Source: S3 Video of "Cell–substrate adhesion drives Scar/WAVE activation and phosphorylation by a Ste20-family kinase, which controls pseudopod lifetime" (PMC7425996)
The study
The authors examine how phosphorylation of the Scar/WAVE complex, which recruits the Arp2/3 complex to build actin protrusions, relates to the complex's activity and to pseudopod behaviour, in Dictyostelium amoebae and mammalian cells.

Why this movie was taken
It follows living Dictyostelium cells in a coverglass chamber while latrunculin A (5 µM), an inhibitor of actin polymerization, is added. Green is EGFP-Nap1, a subunit of the Scar/WAVE complex; red is mRFPmars2-ArpC4, a subunit of the Arp2/3 complex. Single panel, two colours overlaid, AiryScan confocal microscopy. One frame every 30 s; the printed clock (min:s) runs from 00:00 to 20:30. The drug goes in near the start: the movie caption says after frame 2 (after 1 minute), the matching figure legend says at 30 s, so the exact frame is unsure. Scale bar 10 µm. No untreated control is shown alongside; the frames before addition are the only comparison.

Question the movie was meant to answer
Does the distribution of either marker within the cells change after latrunculin A is added, and if so where, when and for how long?

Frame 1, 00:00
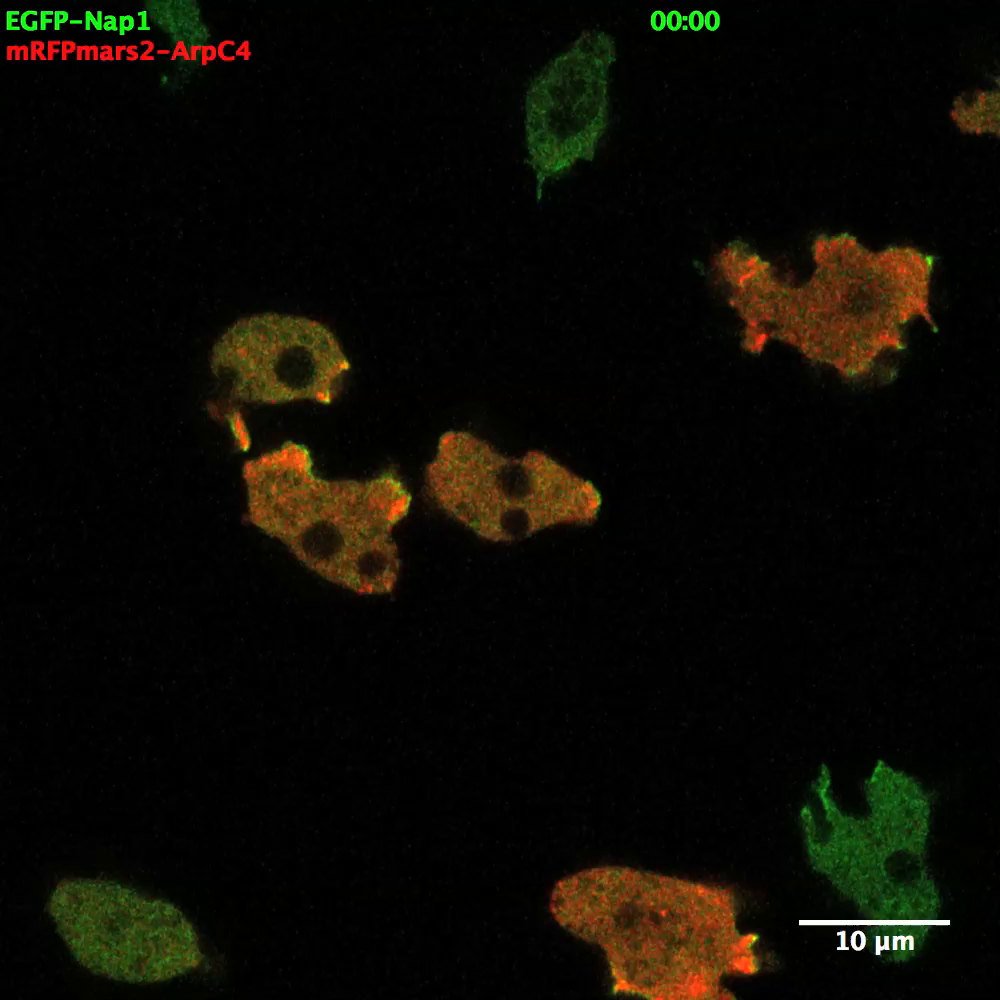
These Dictyostelium amoebae are building actin protrusions at several places on their edges, and this frame is the untreated baseline. In such cells, active Rac is known to recruit the Scar/WAVE complex, which contains Nap1, to the plasma membrane. There the complex activates Arp2/3, which nucleates branched actin filaments that push the membrane outward. Scar/WAVE stays at the membrane, whereas Arp2/3 is built into the network and carried rearward as actin grows.

The frame fits that arrangement. In the doubly labelled cells, Nap1 forms thin, broken rims on the outermost edge of pseudopods, and ArpC4 fills a thicker zone just behind, clearest in the two lobes of the cell with a concave upper margin. Elsewhere along the cortex both are sparse, and much of each protein is diffuse in the cytoplasm, a reserve available for recruitment. The round dark areas exclude both markers and are probably vacuoles or nuclei. Some cells show mostly Nap1 with little ArpC4, probably because expression varies, so they can report only on Scar/WAVE.

Latrunculin A sequesters actin monomers. It will test whether Scar/WAVE needs actin polymerization to reach the membrane, or to leave it, and whether Arp2/3 can still be recruited without new filaments.

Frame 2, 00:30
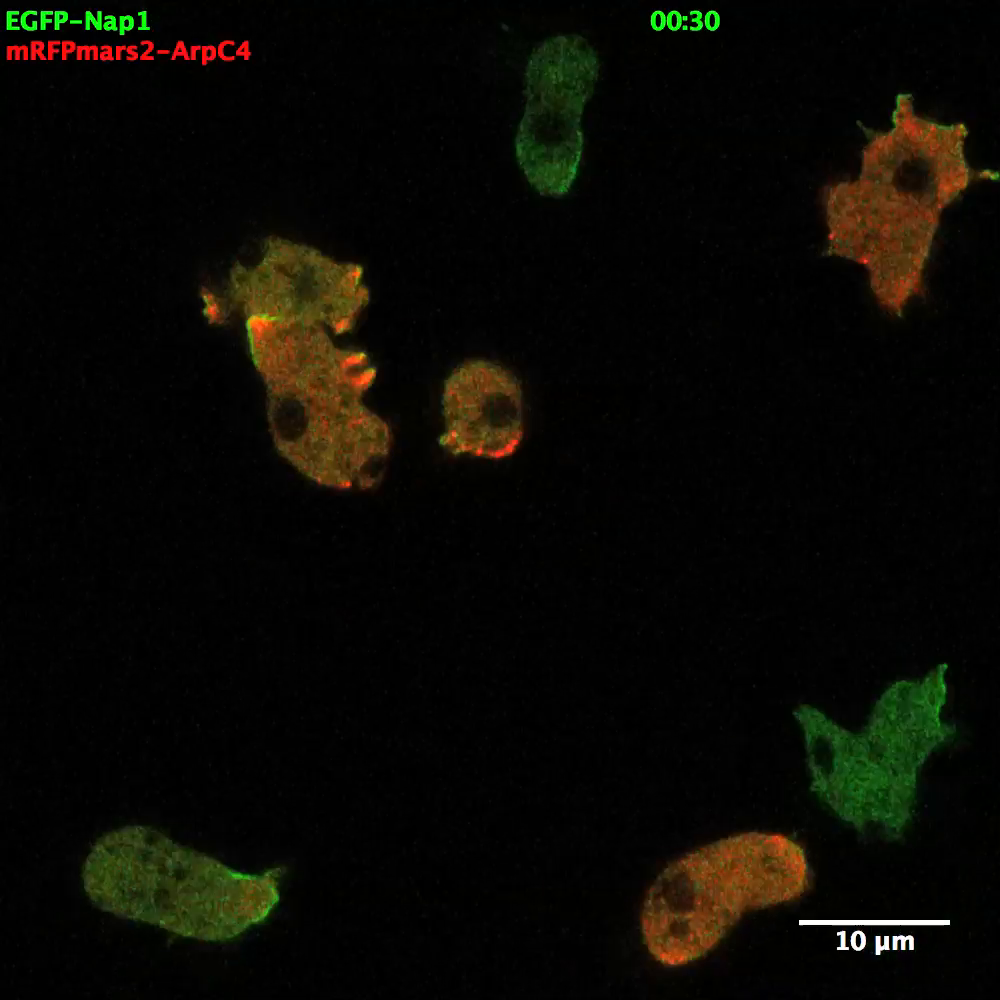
The cells are still replacing old protrusions with new ones, so actin assembly seems intact and no shared latrunculin response is visible. If the drug went in at 30 s, it has not yet taken effect. The formerly two-lobed cell now abuts its upper neighbour, with Nap1 lining its corner beside the contact and ArpC4 packed behind. On its other flank, paired ArpC4-rich prongs, edged by Nap1, could be a macropinocytic cup cut in section. The lower-left cell, nearly smooth before, has a Nap1-rimmed pseudopod at one end with modest ArpC4 behind it, so Scar/WAVE can be recruited there within 30 s.

The middle cell has rounded and carries ArpC4 patches along its lower margin with little Nap1. These may be network left after Scar/WAVE departed, or Arp2/3 activated by WASP instead. Most cells have shifted in a similar direction, so a stage or fluid disturbance may contribute to their displacement; it is not a clean measure of migration.

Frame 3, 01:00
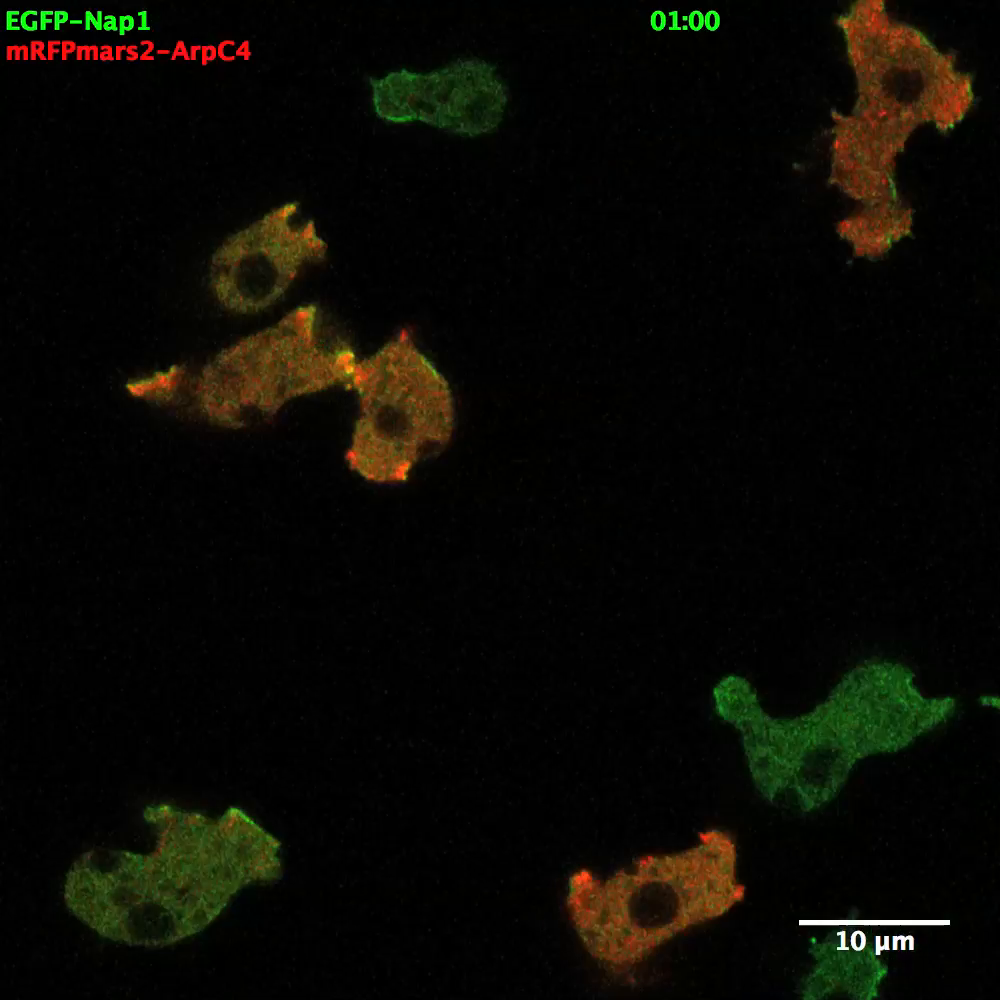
Actin assembly still appears to be running, because the cells have reshaped extensively in 30 s and Scar/WAVE still sits ahead of Arp2/3 in several protrusions. If latrunculin went in at 30 s, it has not yet collapsed these networks, perhaps because it is still mixing and entering the cells; if it goes in after this frame, this is still baseline.

The cell that probably bore the paired prongs is now stretched out, with a Nap1-edged, ArpC4-filled projection and an ArpC4-rich extension at its far end. Both markers concentrate where it meets its right-hand neighbour, probably the formerly rounded cell. That neighbour has lost its ArpC4-lined lower margin and carries separate patches at its corners instead, with a thin Nap1 rim on another flank where ArpC4 is sparse. Scar/WAVE presence and Arp2/3 accumulation therefore need not match at any one instant, even without clear drug action. The lower-left cell has broadened but keeps Nap1 along its blunt front.

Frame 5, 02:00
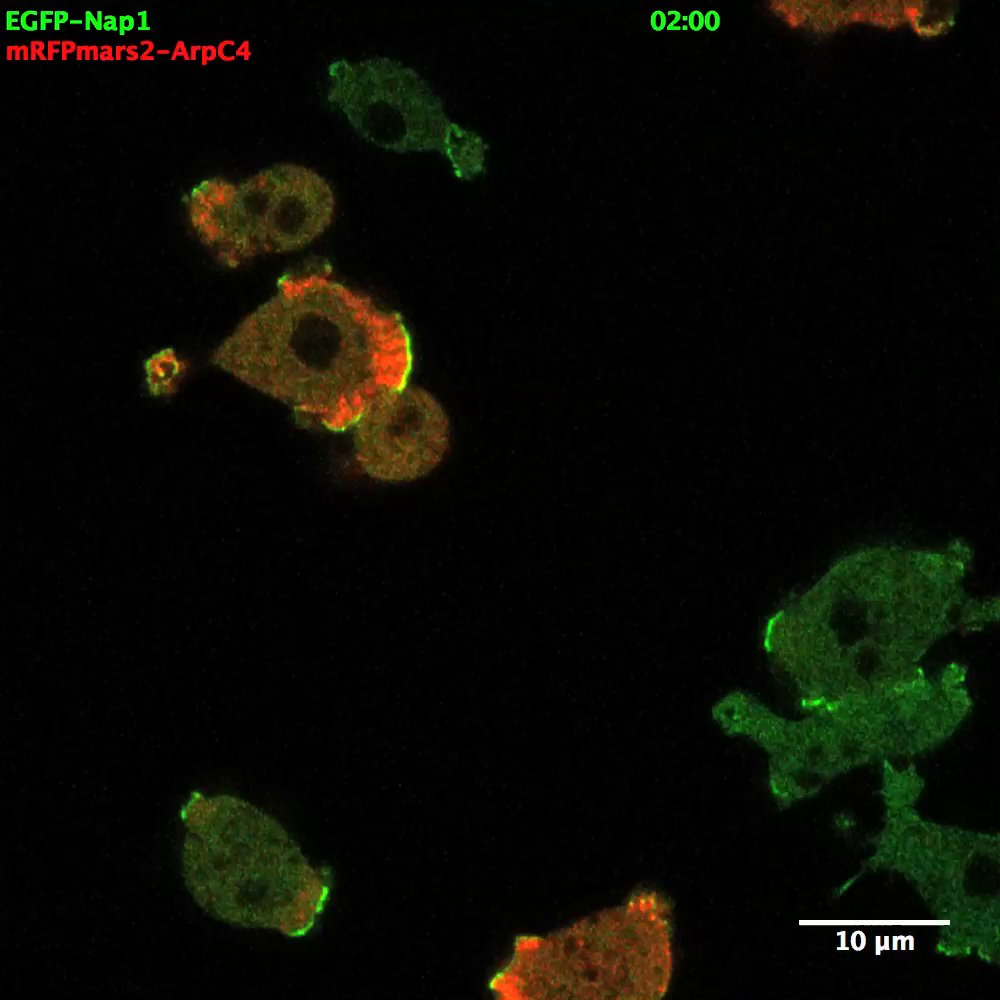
Several cells first lost their protrusions, then recruited Scar/WAVE and Arp2/3 to the membrane more strongly than before. At 01:30 the three neighbouring doubly labelled cells were smooth, with only small ArpC4 patches and one short Nap1 arc. This could be early latrunculin action or a brief recoil from added fluid; a focus shift may contribute. It was not universal: the ArpC4-rich lower cell built up ArpC4 at one end, and a Nap1-rich cell at the field edge carried a long Nap1 rim.

By 02:00 the central cell has a broad front, with an almost continuous Nap1 line on part of its edge and ArpC4 2–3 µm deep behind it. The upper cell's new ArpC4-rich lobe faces away from its former protrusions, and the lower-left cell has Nap1 caps at both ends, while the central cell's round neighbour lacks clear patches. Overall, bright Nap1 now covers about 12% of the cell outlines, against 3–5% in the first three frames. A small Nap1-lined ring off the central cell's pointed rear is probably a protrusion cut by the imaging plane.

The rise may be an early drug response; a rebound is equally possible. ArpC4 shows where Arp2/3 has gathered, not whether filaments are growing.

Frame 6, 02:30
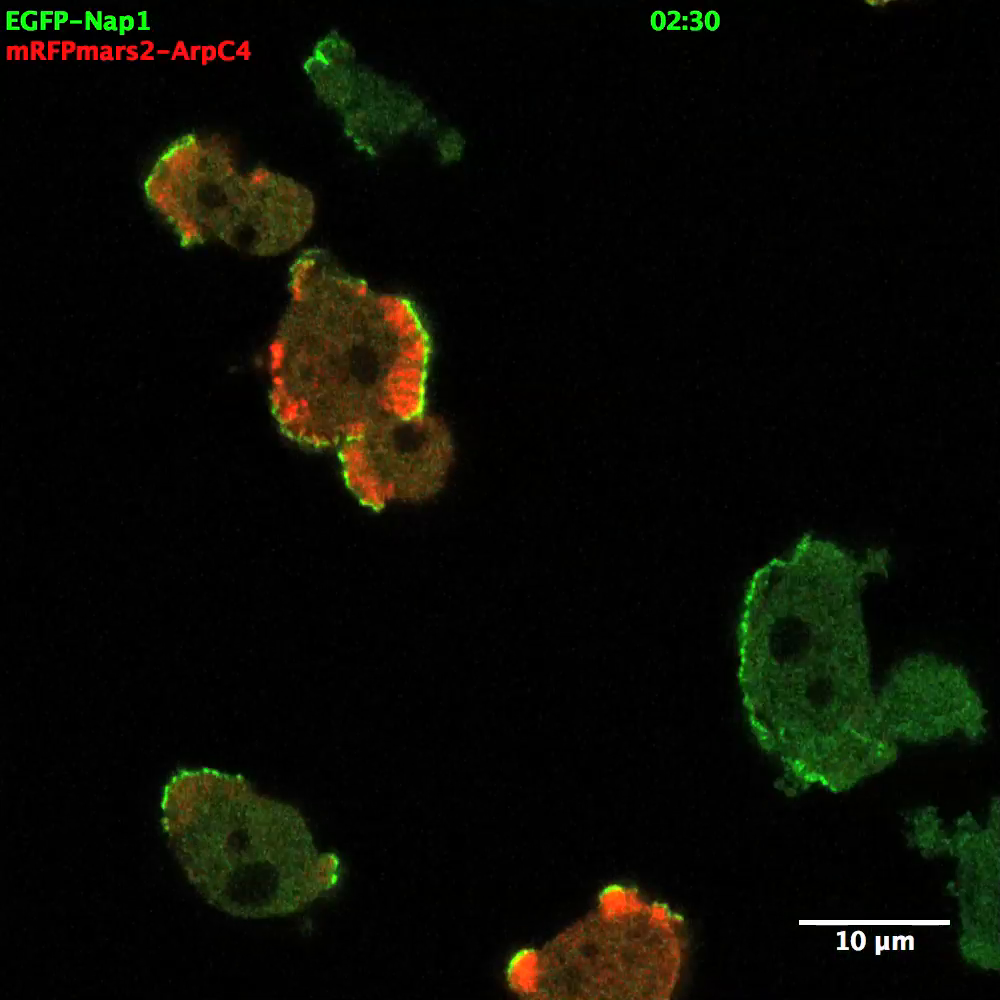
Scar/WAVE is now recruited along longer stretches of membrane in several cells at once, with Arp2/3 gathered behind it; bright Nap1 covers about a fifth of the cell outlines, up from 12% at 02:00. The central cell's round neighbour, bare 30 s ago, has a Nap1-edged, ArpC4-filled flank, and the upper cell's small Nap1 cap has become an arc. The large Nap1-rich cell's short patches have given way to a beaded rim along most of its convex side. Recruitment is not uniform: the lower-left cell broadens one cap while its opposite cap shrinks to a knob.

The central cell keeps its broad front, although its ArpC4 zone is now broken by gaps. Its pointed rear has rounded and gained ArpC4 patches, partly edged by Nap1, so recruitment is no longer confined to its former front and sides.

In neutrophil-like cells, actin assembly feeds back to take Scar/WAVE off the membrane (PMC8185649), so early latrunculin action could explain the spread. A rebound from the disturbance remains possible. The deep ArpC4 zones cannot decide between these, because Arp2/3 gathers at the edge of latrunculin-treated Dictyostelium too (PMC8700165).

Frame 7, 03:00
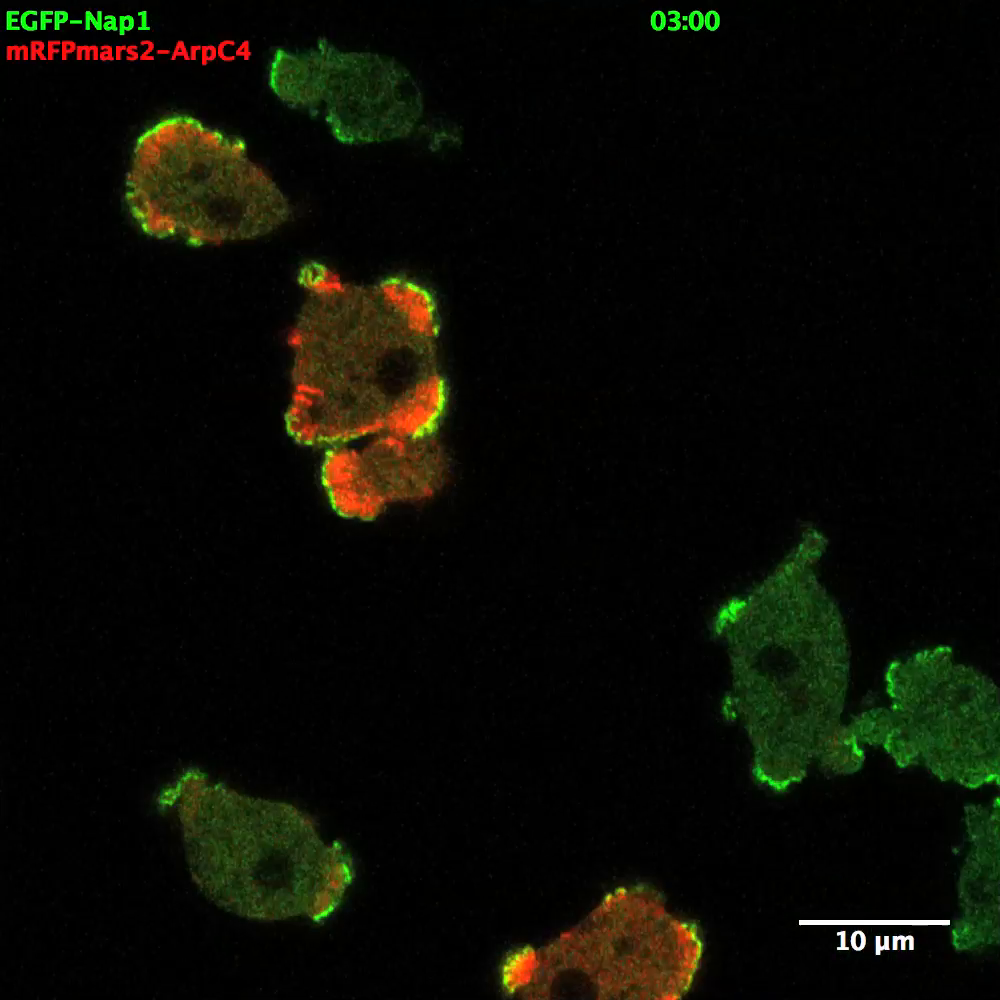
The cells are now holding more Scar/WAVE and Arp2/3 at their edges as a population, while changing shape less. Bright Nap1 covers about a quarter of the outlines, and ArpC4 lines about two thirds of the edge of the doubly labelled cells. The outlines at 02:30 and 03:00 overlap by about 70%, against less than 60% in every earlier interval. Spreading recruitment with slower shape change is what latrunculin might produce.

The rise is shared, but its layout differs between cells. The central cell's broad front has split into two ArpC4-filled corners, each capped by Nap1, with both markers nearly absent between them. The large Nap1-rich cell has exchanged its long beaded rim for a few bright patches, while the upper cell extends a beaded rim around its broad end above a tapered rear. The lower-left cell's two caps have swapped prominence, and the central cell's neighbour has a denser ArpC4 zone.

Pseudopod splitting could produce parts of this pattern without the drug. On some small knobs Nap1 looks crumpled or looped, with ArpC4 at the base of the central cell's knob. These may be collapsing protrusions that keep Scar/WAVE, but protrusions cut obliquely could look the same.

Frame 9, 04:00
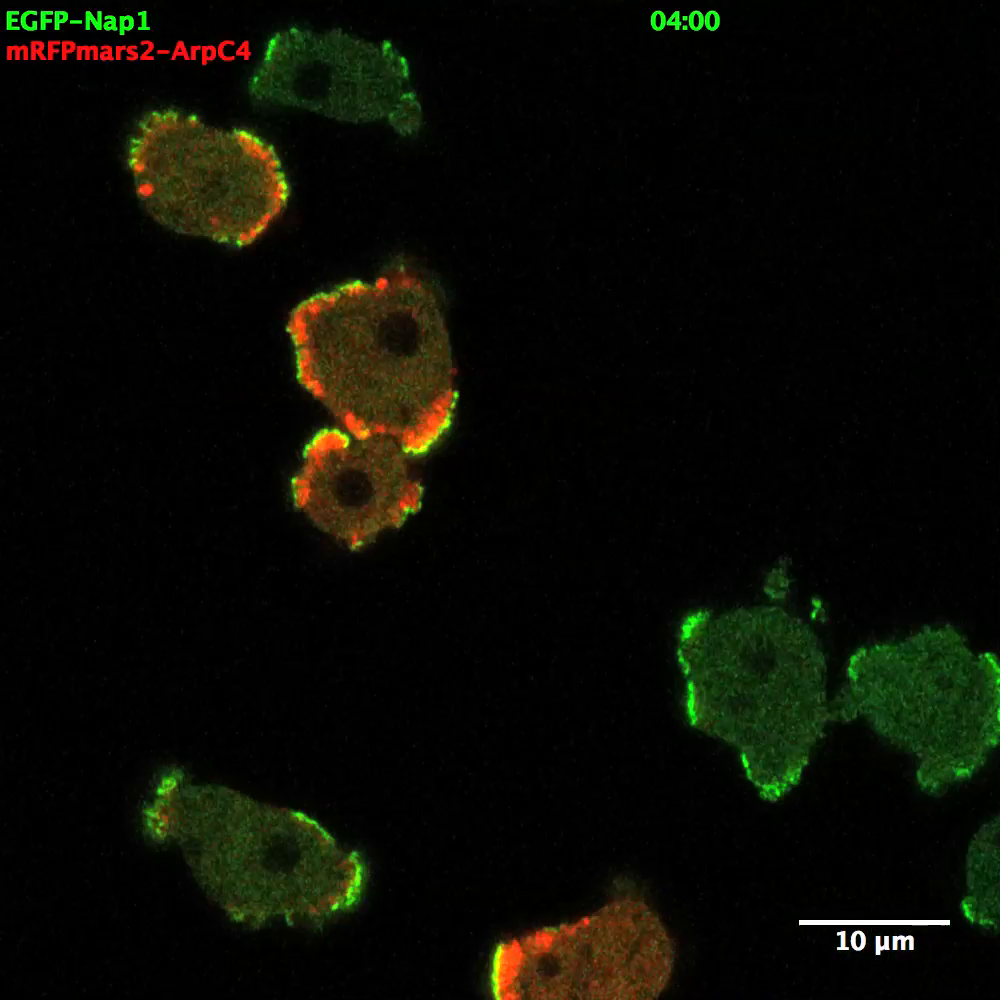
The cells hold Scar/WAVE and Arp2/3 over more of their edges than at any earlier time, and their bodies have become much steadier. Bright Nap1 covers about 27% of the outlines at 03:30 and 25% at 04:00, with ArpC4 along about two thirds of the doubly labelled edge. Cytoplasmic Nap1 has dropped by roughly 13% from the first frames while whole-cell Nap1 has not, so the complex has probably moved from cytoplasm to membrane. Outlines now overlap by about 80% from one frame to the next, a slowing that fits impaired actin assembly.

ArpC4 in the three neighbouring doubly labelled cells forms mostly thin bands or small patches. The central cell loses its upper corner zone and lines its opposite flank with beaded Nap1 over ArpC4 only about 1 µm deep. Its neighbour replaces one dense lobe with a crescent, then several patches. The upper cell builds a Nap1-edged ArpC4 band on its former tapered rear, while its old front keeps ragged Nap1 with little ArpC4. Thinner zones could mean slower filament growth, yet young protrusions look similar, and the lower cell keeps a cap about 2 µm deep.

The lower-left cell's crumpled knob swelled into an ArpC4-filled cap at 03:30 before becoming ragged again, so crumpled Nap1 does not reliably mark collapse.

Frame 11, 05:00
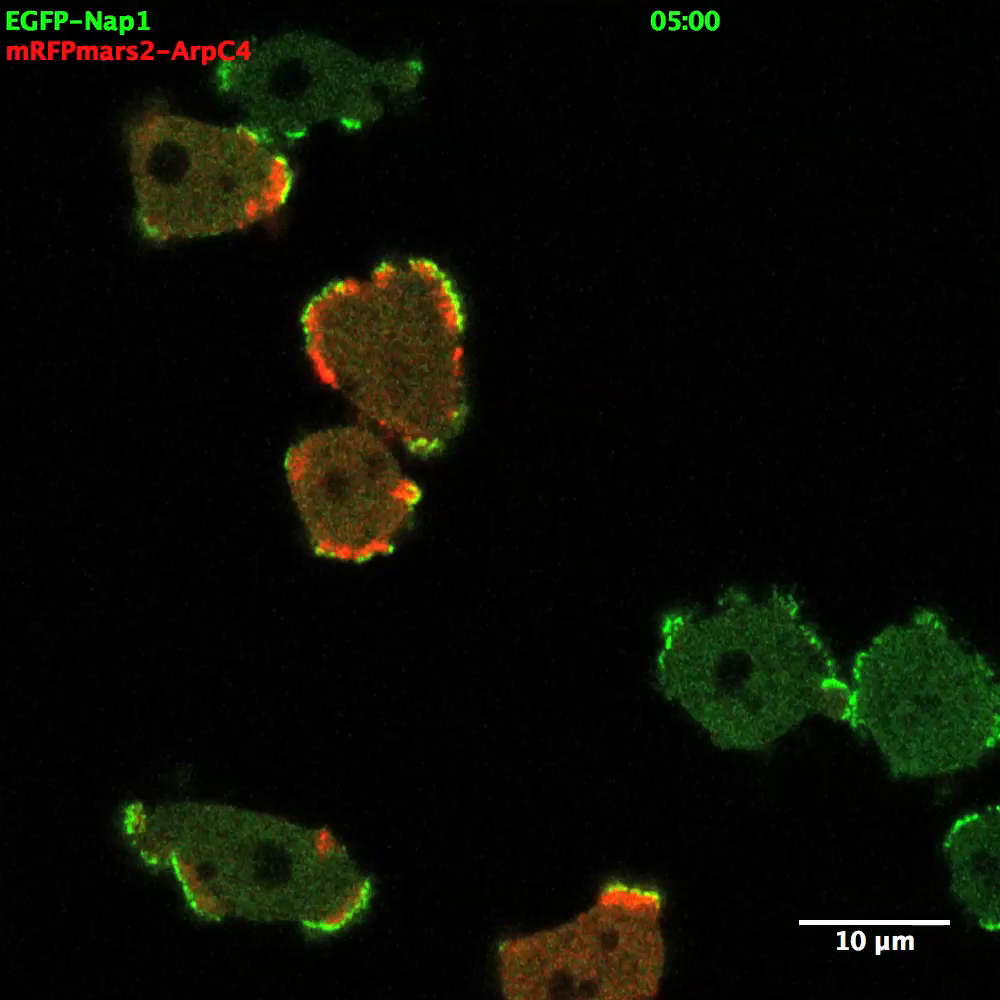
The cells keep their enlarged Scar/WAVE and Arp2/3 zones some four minutes after the probable drug addition, while moving them between sites. Bright Nap1 has eased to about 17% of the outlines, still three to four times its level in the first frames, and the cell bodies remain steady, so a shared response probably persists.

Both recruitment and loss continue within it. The lower cell loses its deep cap and, on an edge with little ArpC4 at 04:00, builds a small patch by 04:30 and a dense Nap1-capped ArpC4 zone by 05:00. The upper cell clears Nap1 from its ragged old end and gathers ArpC4 at the opposite one. The thinning noted at 04:00 therefore does not progress into a general loss.

Two sites suggest that Scar/WAVE can leave before Arp2/3 does. Part of the central cell's Nap1-lined flank becomes an ArpC4 band with little Nap1 by 04:30, and a small Nap1 cap on the lower-left cell leaves a bare ArpC4 patch. This may be network outlasting its activator. The central cell's lower corner does the reverse, keeping ragged Nap1 while its ArpC4 fades.

